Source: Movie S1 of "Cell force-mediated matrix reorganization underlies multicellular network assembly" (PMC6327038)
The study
The authors culture human umbilical vein endothelial cells (ECs) on natural and synthetic fibrous matrices, vary the physical properties of the matrix, and ask how these properties influence the way the cells arrange themselves.

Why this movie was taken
It is the Matrigel time-lapse, on a reconstituted basement membrane gel; the text cites it for the untreated control gel, without glutaraldehyde crosslinking. ECs express lifeAct-GFP, which labels F-actin (cyan). Fluorescent microspheres 1.0 µm in diameter (Fl-µS, white) were mixed into the Matrigel before it set, so their positions report on the gel itself. Three panels show the same field: left, F-Actin; middle, Fl-µS; right, merge. Confocal imaging began immediately after the cells were seeded. The printed clock runs from 00:00 to 08:00 (hours:minutes) over 51 frames; the exact frame interval is not stated. Scale bar 250 µm.

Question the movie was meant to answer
How do the cells and the beads in the underlying gel each behave over the hours after seeding, and is there any relation between the two?

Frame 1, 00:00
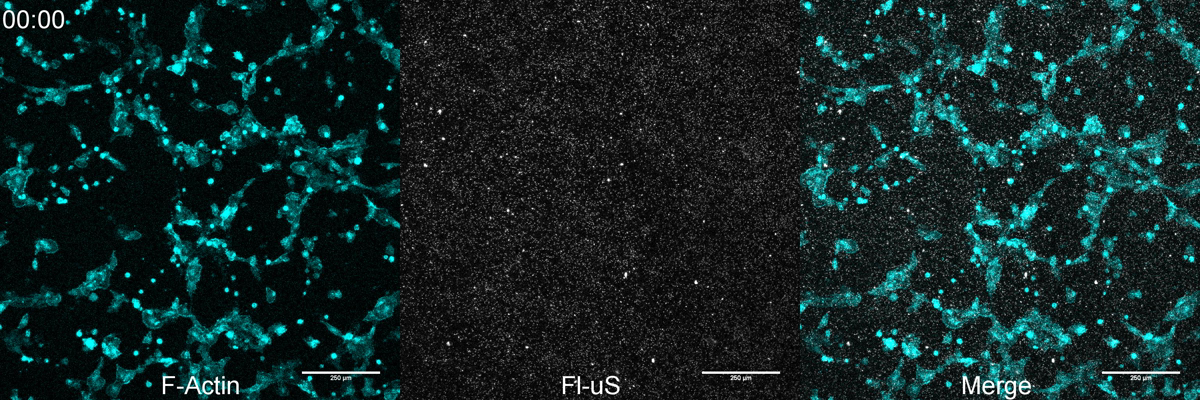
Endothelial cells from umbilical vein are settling on Matrigel, a soft gel of laminin, collagen IV and other basement membrane proteins. The cells grip such a matrix mainly through integrins, and actomyosin contraction pulls on those adhesions. In other work on soft, deformable matrices, this traction displaces and aligns the matrix, and neighbouring cells can sense the resulting strain and extend toward one another (PMC10797481), although soluble signals and direct cell contact could also guide assembly. LifeAct-GFP shows where the cells and their F-actin are, while beads trapped in the gel report whether the matrix itself is moved, so the experiment can ask whether cell arrangement and gel displacement go together.

At clock zero the cells are already partly organised: many have spread into broad, flattened shapes and touch end to end in loose, branching chains around cell-free gaps. Some attachment and spreading has therefore probably occurred before the first image. Others remain small, round and bright, probably cells not yet spread, though some may be dying. The beads look scattered almost evenly, apart from a few bright spots that are probably bead clumps, yet their signal is already 15–20% higher beneath cells than in open gel. Some gel has probably been pulled in since the cells attached, but no bands are visible. This distribution is the reference for later displacement.

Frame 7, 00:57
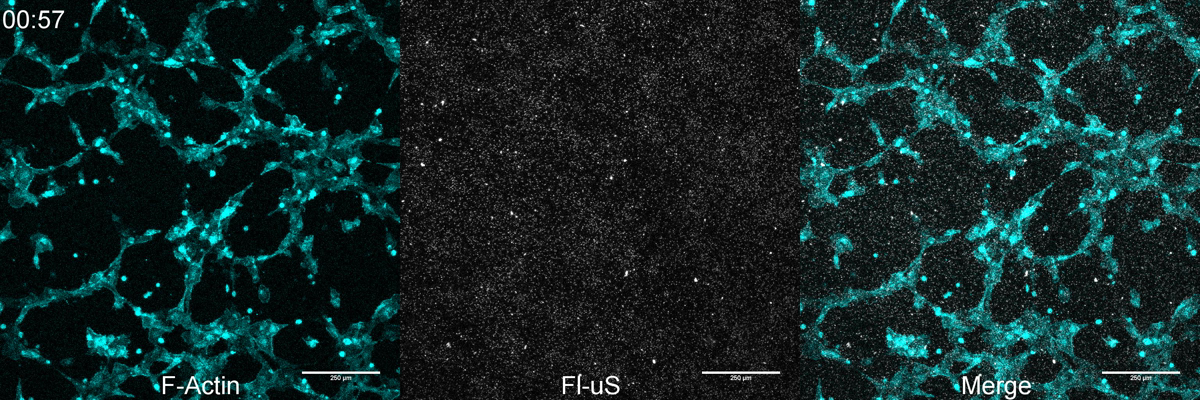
The endothelial cells are joining their loose chains into a network, and they are already hauling the gel along with them. Neighbouring cells lengthen and meet end to end: near the centre, one cell stretches a thin process along the edge of a gap until, by about 00:38, it reaches a process from the opposite group, nearly closing a ring. Toward the lower left, separate patches become one continuous cord. Fewer round cells lie alone, probably because many have spread or joined cords. Actin-driven protrusion and new cell–cell junctions would explain this linking.

The beads show no obvious bands yet, but they move across the whole field, typically by about 9 µm and by 20–30 µm in places. The motion is coherent: beads in the gaps head mostly toward denser cells, and the flow converges on the forming nodes from several sides at once. Stage drift, which would shift everything one way, cannot do this, so cell traction is the likely cause. Bead signal beneath cells rises to about 25% above that in the gaps. Gel motion and linking therefore begin together; the slight gathering is only the first accumulation of that flow, and this timing cannot show which drives the other.

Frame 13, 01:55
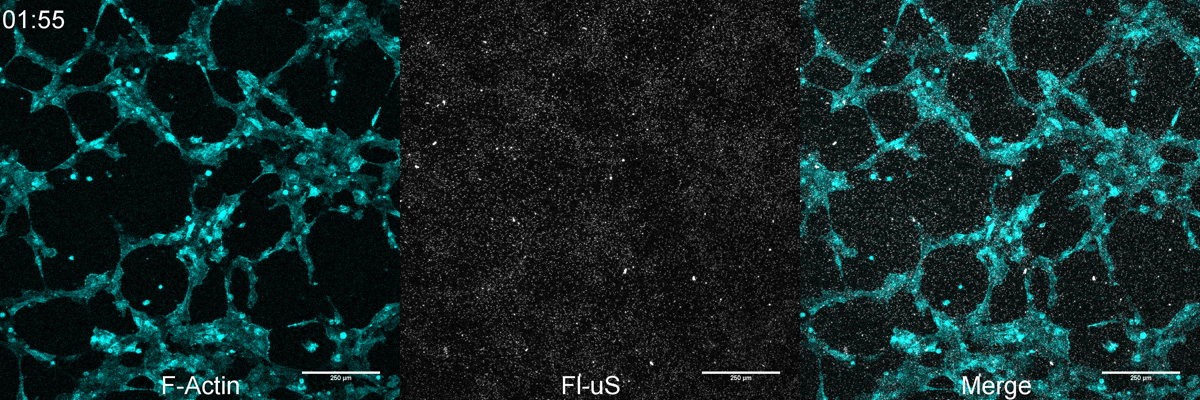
The endothelial cells are shifting from making first contacts to contracting and remodelling the network. Cords tighten around smoother, rounder gaps, as expected if actomyosin tension now passes between cells through their junctions. Stragglers are drawn in: one isolated cell below the large right-hand cell sheet moves roughly 50 µm to its edge, and the gel around it moves about 20 µm the same way, so the cell is partly carried and probably crawls the rest. Patches near the bottom merge. A thin strand closes a new gap above this sheet. Elsewhere, the bridge between the central cluster and the sheet thins and appears to part by 01:55, so links are tested and some are lost, probably under tension.

The gel keeps flowing toward the cells at about 9 µm per hour, fastest on the approaches to the sheet and the central cluster, and most beads in the gaps head up the slope of cell density. The bead signal now looks faintly patchy, about a third higher beneath cells than in open gel. Individual beads in cell-free gel travel with this flow, so the pattern reports gel being gathered. Visible gathering builds more slowly than the cords because it sums a flow that has run since the first hour.

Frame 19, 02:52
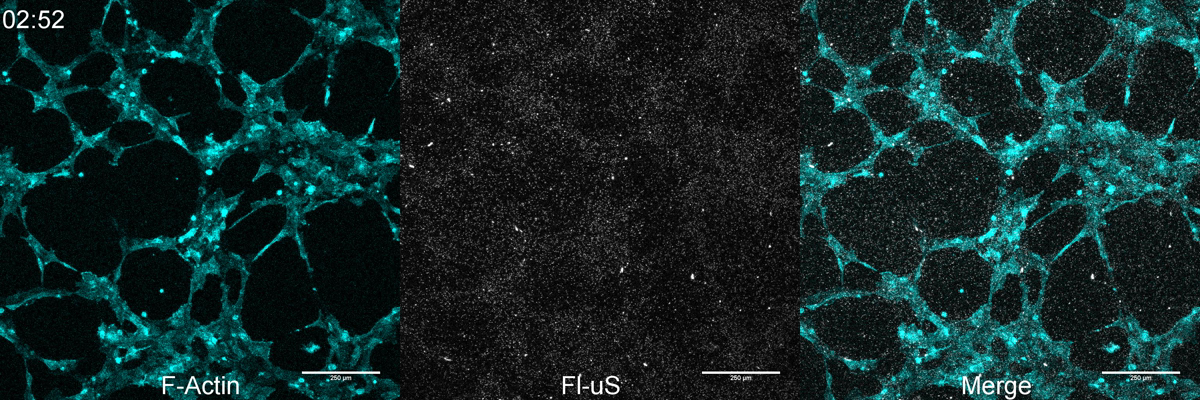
The endothelial network is now pulling itself taut and compacting. The right-hand cell sheet closes a small internal gap, and its ragged lower margin becomes a smooth arc, edged by a thin actin-rich strand from about 02:24. The cord leaving its lower stalk toward the central loop straightens and narrows. This is what actomyosin tension carried across cell–cell junctions would produce.

Protrusion continues alongside: after the earlier bridge parted, the stalk and the central cluster are rejoined by a new thin process by about 02:43. Another process reaching into the large lower-right gap thins without clearly finding a partner, so not every extension becomes a link.

The gel is compacting under the nodes as the cells do. Beads from the lower-right gap stream up toward the sheet while those in the large left gap spread outward from its middle to every rim, typically 10 µm in this hour and over 17 µm for the fastest tenth. A patch of gel around the sheet now covers about three quarters of its starting area, while a patch in the left gap has stretched by about 40%. Bead signal is about 40% higher beneath cells than in open gel. The pattern still looks faint, yet cells and gel are being drawn to the same places, so the cells are deforming their substrate on a large scale as they rearrange.

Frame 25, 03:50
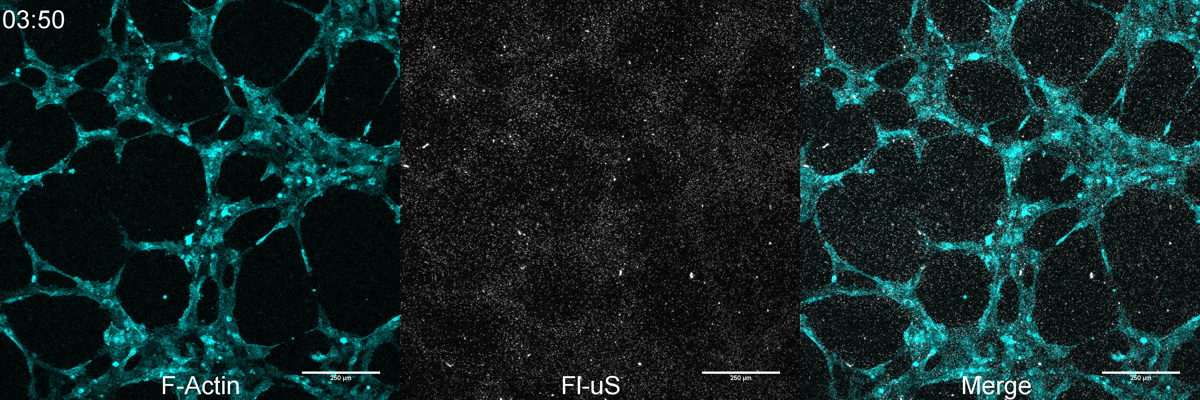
The endothelial cells are now reinforcing some links while letting others weaken, so the network becomes coarser. The new thin process between the central cluster and the right-hand stalk broadens into a cord by about 03:21, as cells from both sides appear to extend along it. Just above, a patchy contact with the upper node becomes a narrow, continuous strand by about 03:31. Below the cluster, the gap between two parallel strands shrinks to a small slit, consistent with tension and junction growth zipping them together. The stalk's other cord thins to a fine tether at the central loop, and the process in the lower-right gap still finds no partner. Cell-covered area, steady at about 32% of the field for the past two hours, has begun to fall, to about 29%, as expected when contraction outpaces spreading.

The gel flows on toward the cells at about 10 µm per hour, and bead signal beneath cells is now about 45% above that in the gaps. The left gap's gel keeps stretching: its middle is still well stocked with beads but is thinning. Gel beside the rebuilt links moves only about 5–12 µm, and not so as to bring the two sides together. These particular links were therefore probably made by protrusion and cell–cell contact, on a gel that the network as a whole is steadily gathering.

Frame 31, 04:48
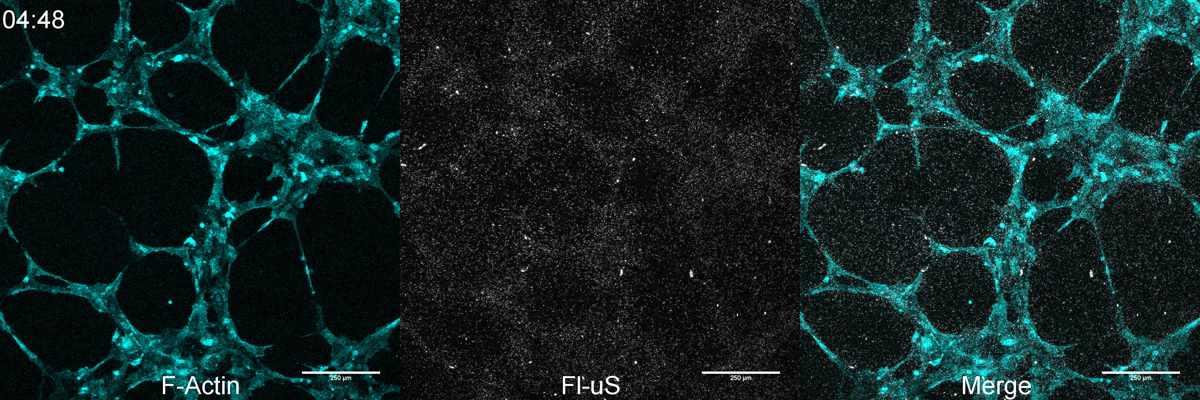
The endothelial cells are still probing open gel while their established links thicken or stretch thin. The long process in the lower-right gap, which had seemed to be failing, lengthens by roughly 60 µm, mostly before about 04:20. A protrusion from the bottom cell mass comes up toward its tip, though contact is not clear by 04:48. The fine tether from the right-hand stalk to the central loop is drawn out longer and fainter but still reaches across; it is the remnant of the old cord, probably stretched by tension. The strand joining the central cluster to the upper node broadens, and the slit below nearly closes, so the parallel strands are still zipping together, as tension and junction growth would produce.

Gel flow is at its fastest, about 12 µm per hour, still mostly toward the cells, and bead signal beneath them is about 50% above that in the gaps. Along the lower-right process the gel is being pulled apart: its upper end moves about 20 µm toward the stalk while gel near the tip stays still and gel below creeps toward the bottom mass. The process therefore grows out over, and partly against, stretching gel, so its advance cannot be passive carriage; actin-driven protrusion is the likely cause.

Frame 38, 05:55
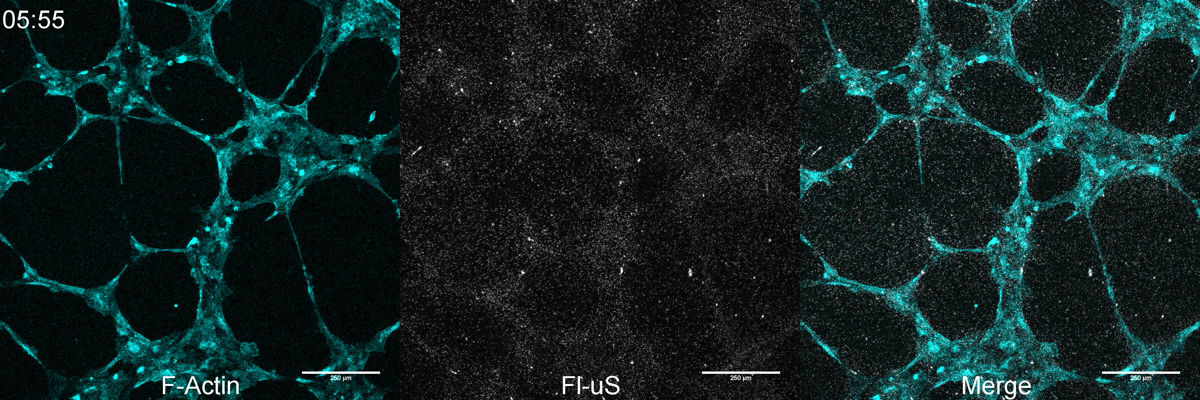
The endothelial network is trading weak links for lasting ones. The long process in the lower-right gap and the protrusion from the bottom cell mass meet by about 04:57, and, after an actin-poor stretch appears higher up, form one taut strand dividing the gap from about 05:36. The stretched tether between the right-hand stalk and the central loop breaks between 05:07 and 05:17, leaving a stub on each side that shrinks back, as overloaded adhesion or loss of the junction would produce. The cord running left from the central cluster also parts at about 05:07, but is bridged again by a fine, straight thread by 05:26, so a break can be repaired within 20 minutes. In the large left gap, a process lengthens by roughly 50 µm toward a fainter one opposite, without meeting it.

The right-hand sheet compacts along its lower margin into actin-rich cords. One spindle-shaped cell moves about 30 µm away from the sheet and shortens over gel that hardly moves, so it leaves by its own activity.

The gel flow continues, typically about 10 µm in this interval, and bead signal is nearly 60% higher beneath cells than in open gel. Near the new strand, however, the gel's middle moves only about 5 µm while the upper end is drawn about 20 µm toward the stalk: the bridge forms across gel that is being stretched, not because gel brings its ends together.

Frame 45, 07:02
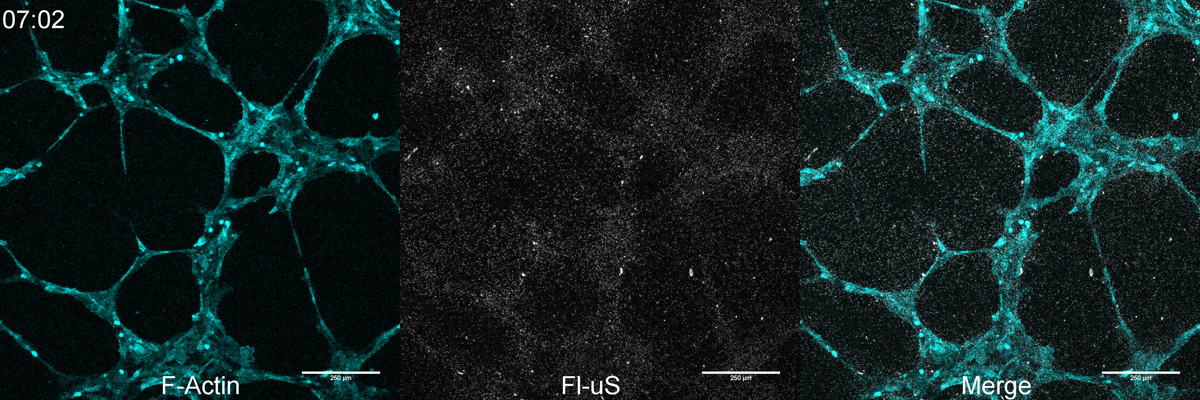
The endothelial network is now mostly consolidating, and several links and exploratory processes fail. In the large left gap, the tip of the long process drops back by roughly 40 µm, almost all by 06:04, then holds, and the fainter process opposite never meets it. Meanwhile the base of the long process is drawn a similar distance up into the upper-left node, and beads at that base move 30–40 µm with it. Its length ends almost unchanged, so after the early collapse it regrows about as fast as node and gel carry it away from its partner. Above, a thin strand zips into the thicker cord running to the upper node, and the small upper-left ring shrinks. The cord from this ring to the cell group at the left margin thins to one spindle-shaped stretch with only a faint trace beyond. Beads on its two sides move apart, by roughly 30 µm, so opposing pulls probably strain this link. The lower-right bridge persists, though an actin-poor stretch appears in it from about 06:33. The spindle-shaped cell that had left the sheet is round by about 06:14, perhaps losing adhesion, dying or entering mitosis.

Gel motion elsewhere is slowing, to about 7 µm per hour, but remains directed toward the cells. Bead signal beneath cells is over 60% above that in the gaps, as the cells draw together onto about 20% of the field.

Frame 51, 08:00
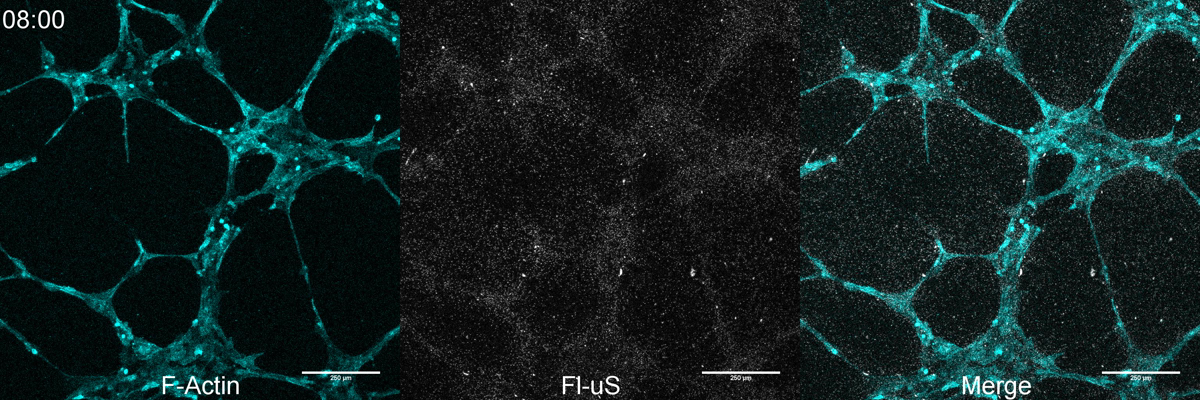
The endothelial network is holding its layout and tightening slowly, probably because contraction through cell–cell junctions now outweighs new protrusion. The central stalk narrows as its ragged edge facing the large lower-right gap smooths, and the small gap beside the right-hand sheet shrinks. The long process in the large left gap moves another 25–30 µm toward the upper-left node, but its base moves equally far and its length holds, so it is being carried along more than retracted. The faint link from the upper-left ring to the left-margin cells gives way, leaving a gap of about 60 µm. The lower-right bridge persists. The cell that rounded near 06:14 is still round and single, making mitosis less likely than detachment or death.

The gel is slowing with the cells, to about 6 µm per hour, although beads beneath the base of the left-gap process still move 25–29 µm toward the node. Compared with clock zero, bead signal beneath cells is now about two thirds higher than in open gel, up from under a fifth, and traces the nodes and cords. Since beads in the gaps were displaced steadily toward these places throughout, this is gel gathered by traction. It grew up together with the network, so the order of events does not separate guidance by the gel from gathering by the cells.

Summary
Endothelial cells on Matrigel assemble by extending actin-rich processes, joining neighbours and contracting, and they drag the soft gel with them throughout. At 00:00 partly spread cells already form loose, branching chains, with many round cells between them. By 00:57 chains are linking, and by 01:55 most cells belong to cords around rounded gaps. From 02:52 to 04:48 cords straighten, parallel strands zip together and new processes rebuild some lost links. Around 05:00 one long process bridges the lower-right gap, while a stretched tether snaps. From 07:02 to 08:00 the network mostly holds its layout and tightens. Cells cover about 32% of the field at 01:55–02:52 but only 19% at 08:00, so they compact strongly. Beads move toward cells from the first hour, at about 9–12 µm per hour until 05:00 and 6 µm per hour at the end, and their signal beneath cells rises steadily from 18% to 67% above that in the gaps. Actomyosin tension carried through junctions and into the gel probably drives this: in other work, endothelial traction exceeds Matrigel's yield stress, and inhibiting myosin II slows hole growth in epithelial cultures on it (PMC6834294).

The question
The cells go from loose chains to a coarse network, and the beads go from nearly even scatter to the same pattern, and the two are tightly related. Over 8 hours gel positions move by a median of about 60 µm, in nearly straight paths, and some single beads by 150–200 µm. The flow converges on nodes and diverges from gaps: gel around the right-hand sheet shrinks to about half its area, while gel in the left gap stretches about 2.7-fold. On the companion crosslinked gel, cells carrying the same reporter spread without cords, beads move only about 4 µm and the bead signal stays flat, so neither leakage of actin signal nor the presence of cells alone explains the pattern. Gel motion starts with the first linking, and the first hour's convergence matches cell positions at 01:55 (r = 0.79) rather better than those at 00:00 (r = 0.67). This fits mutual pulling, but cells were already organised at 00:00, so the movie alone cannot prove that gel movement guides assembly.

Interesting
1. Gaps merge and round up as weak strands fail or zip together, resembling a tearing, coarsening sheet. Links fail where the gel on either side is pulled apart, as at the left margin by 08:00, and one parted cord was rebridged within 20 minutes (05:07–05:26). Tension may select which links last; I am fairly confident of the coarsening, less of the cause. Inhibit myosin II after 02:00, or cut strands by laser and measure recoil of cells and beads.

2. Two processes meet different fates on moving gel. The lower-right one reaches its partner by about 04:57 while the gel beneath it stretches, whereas the left-gap one is carried back with its node and the gel, its length nearly constant after 05:55. Whether protrusion outruns gel flow may decide success. This rests on few examples; track many processes against local bead motion, with VE-cadherin labelled or blocked.

3. Stretching and thinning do not match everywhere: relative bead signal falls by about 30% in the middle of the left gap but hardly at all in the lower-right gap, whose gel patch also expands about 1.8-fold. Gel thickness, bead depth or focal height may differ. I am unsure; volumetric bead tracking, then detergent release of the cells, would separate these and show whether the gel's displacement is permanent.

